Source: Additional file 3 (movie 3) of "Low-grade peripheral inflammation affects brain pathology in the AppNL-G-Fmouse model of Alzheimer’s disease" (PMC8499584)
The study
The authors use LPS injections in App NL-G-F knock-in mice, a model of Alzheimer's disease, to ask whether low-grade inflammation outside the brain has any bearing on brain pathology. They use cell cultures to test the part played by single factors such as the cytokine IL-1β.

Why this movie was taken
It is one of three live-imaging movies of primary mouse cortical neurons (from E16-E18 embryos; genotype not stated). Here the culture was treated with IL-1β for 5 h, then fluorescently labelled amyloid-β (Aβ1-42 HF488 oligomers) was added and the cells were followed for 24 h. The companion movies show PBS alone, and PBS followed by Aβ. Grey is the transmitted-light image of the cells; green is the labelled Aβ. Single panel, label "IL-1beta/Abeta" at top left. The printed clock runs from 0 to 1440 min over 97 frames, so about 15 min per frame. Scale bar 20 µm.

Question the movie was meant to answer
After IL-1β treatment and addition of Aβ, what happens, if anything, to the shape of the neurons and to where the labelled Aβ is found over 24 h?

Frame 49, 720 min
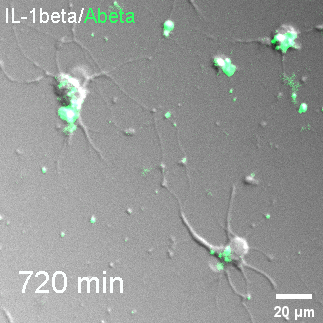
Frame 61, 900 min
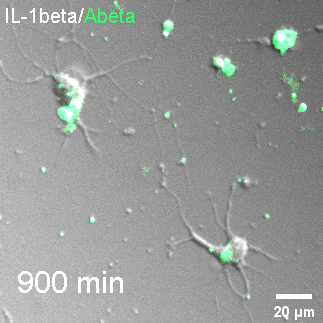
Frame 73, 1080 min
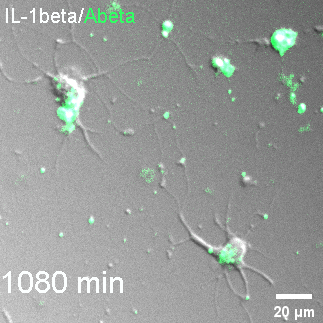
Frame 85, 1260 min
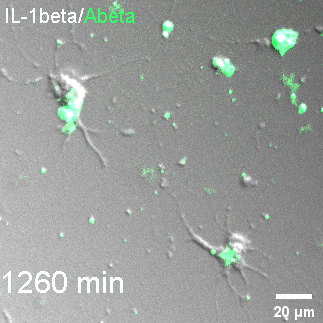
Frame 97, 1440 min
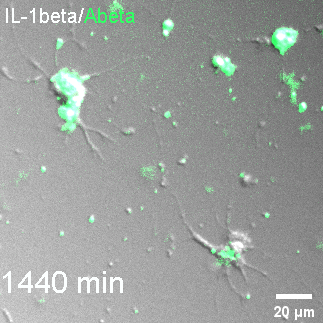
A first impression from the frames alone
Abrupt whole-soma Aβ coverage comes hours after structural damage and looks like a second, different way of acquiring Aβ. Seen: both somata carry slowly growing puncta for hours, then Aβ covers most of the soma within one or two 15 min frames and stays. The third neuron had contracted about 6 h earlier, and the large soma had been irregular for about 15 h. Inference: slow puncta fit surface binding plus endocytosis, whereas the jump fits membrane failure exposing lipids, proteins or nucleic acid that bind Aβ. If so, much of the late 'neuronal Aβ' in such assays is a result of death and would inflate uptake measurements. The notes report similar coverage in the companion culture without IL-1β, so it is not specific to IL-1β.

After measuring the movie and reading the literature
Damaged neurons suddenly gain labelled amyloid coverage
In four neurons across two cultures (with and without IL-1β), labelled amyloid abruptly spread over much of an already deformed cell body, 6 to 15 hours after the deformation in three and about 1 hour after in one; late failure of the cell's outer membrane is a likely cause but was not tested.

What cannot be shown comes first: no viability dye or unclipped intensity exists here, so whether these cells' membranes failed is untested. What can be shown is a sudden change in where labelled amyloid-β sits, in four neurons of two cultures.

In the IL-1β/Aβ movie the upper-right neuron gains green area until about frame 35, when its soma shrinks and brightens. For six hours the area falls slightly. Between frames 59 and 60, 116 pixels light up and stay lit. The large neuron deforms at frames 30-31, keeps gaining slowly, and jumps by 109 pixels between frames 91 and 92, over its upper soma only. A blind detector found these as the only steps above 100 pixels in the movie. Sharpness and drift do not explain them; debris was somewhat brighter at 92, but equally so at 87 without filling. Two cautions: the display is clipped, though unclipped dark pixels also jump, and both steps partly regain coverage lost in the frames before, so the net excess at the step frame is about 20 and 60 pixels.

Without IL-1β, a left neuron collapses at frame 37, stays flat for seven hours and gains 248 pixels at frame 65. A right neuron condenses at 36-40 and fills over 40-42, without a stall and with only small detector hits. 

Counts: damage came before the gain in 4 of 4 cells, by 6-15.5 h in three and about 1 h in one. Accumulation stalled first in 2 of 4. Four of six collapsed cells filled; the other two were followed for only about 4 h. Neither of two uncollapsed companion neurons filled. Collapse was judged by eye.

Late membrane failure of a dead cell fits best, at about 55%. A change in outline on the step frame in 2 of 4 cells supports it weakly: the score also reacts to drifting debris, a moving blob may explain one case, and the large neuron shows little. Binding to exposed surface lipids, and redistribution or dequenching of Aβ already inside, remain open. The first reader's binding partners, and the claim that much late signal results from death, are untested.

The paper's text and Fig. 9 give Aβ near somata and population lifetimes, not this order; Fig. 8 was not opened. The nearest opened study, PMC7658065, images oligomer uptake in neurons and counts dead cells at end points. Dead cells admitting probes is ordinary. What may be new is the single-cell order, in four cells, as a caution for 24 h uptake assays; Aβ imaged with an impermeant dye would decide it.

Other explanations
(a) Outer-surface binding after lipid scrambling without rupture: about 20%. For: affinity of Aβ for acidic lipids (general knowledge). Against: such exposure is expected early, yet the step is 6-15.5 h late in 3 of 4 cells. Untested. 
(b) Redistribution or dequenching of Aβ already in the cell: about 15%. For: coverage had dipped before the step in third, large and companion left, and the paper warns of HF488 quenching. Against: by eye the bright puncta do not fade at the step; clipping prevents an intensity balance. 
(c) Focus, gain, display threshold, or local movement of the cell through the focal plane: about 7%. For: one focal image per time, partial regain of lost coverage, debris brighter at 92. Against: four different times, one cell at a time, sharpness unchanged, coverage lasts; a slow rise through a threshold would not give 0 -> 122 in one frame, but a steep rise within 15 min would look the same. 
(d) A floating clump landing on the cell: about 3%. Against: the gain follows the cell outline and persists; drifting material at the lower neuron (frames 39-42) left again (a check and the movie sheet).

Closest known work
Nearest opened: PMC7658065 (passages). Same: Aβ42 oligomers on primary neurons, live imaging, punctate and diffuse label, and death (44% at 3 days by an impermeant nuclear stain). Differs: death is an end-point count; no per-cell sequence of collapse then sudden Aβ gain in the passages read. What is left as new is only that sequence. 
PMC4067742 (passages): HF488-Aβ enters SH-SY5Y cells by endocytosis and aggregates in lysosomes; accounts for the punctate phase, nothing found on death. 
PMC8123703 (opened by word search): Aβ42 in neurons over 24 h goes to lysosomes; nothing found on dead cells. 
PMC9389591 (opened by word search): Aβ-derived trimer with cells; nothing found on dead cells. 
Not opened, abstract only: PMC5007472 (propidium iodide as a live death readout, bacteria), PMC5831225 (plaques proposed to derive from dead Aβ-filled neurons), PMC11425970 (exposed phosphatidylserine around plaques). 
From memory, untested: Aβ binding to cells exposing phosphatidylserine; sticky labelling of dead cells by fluorescent peptides.

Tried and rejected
Movie-wide focus, gain or drift jump: rejected; focus change local to one cell not excluded. Slow rise crossing a display threshold: rejected at 15 min resolution. Need for IL-1β: rejected, 2 cells in PBS/Aβ do it. Fixed lag: rejected, 1 to 15.5 h. Collapse being enough for filling: not supported, 2 of 6 collapsed cells had not filled in about 4 h. A stall in every cell: rejected, 2 of 4 only. Absolute amounts, and the share of late signal due to death: not measurable because of clipping. Green frame-to-frame correlation: rises in all cells with signal, so not used.

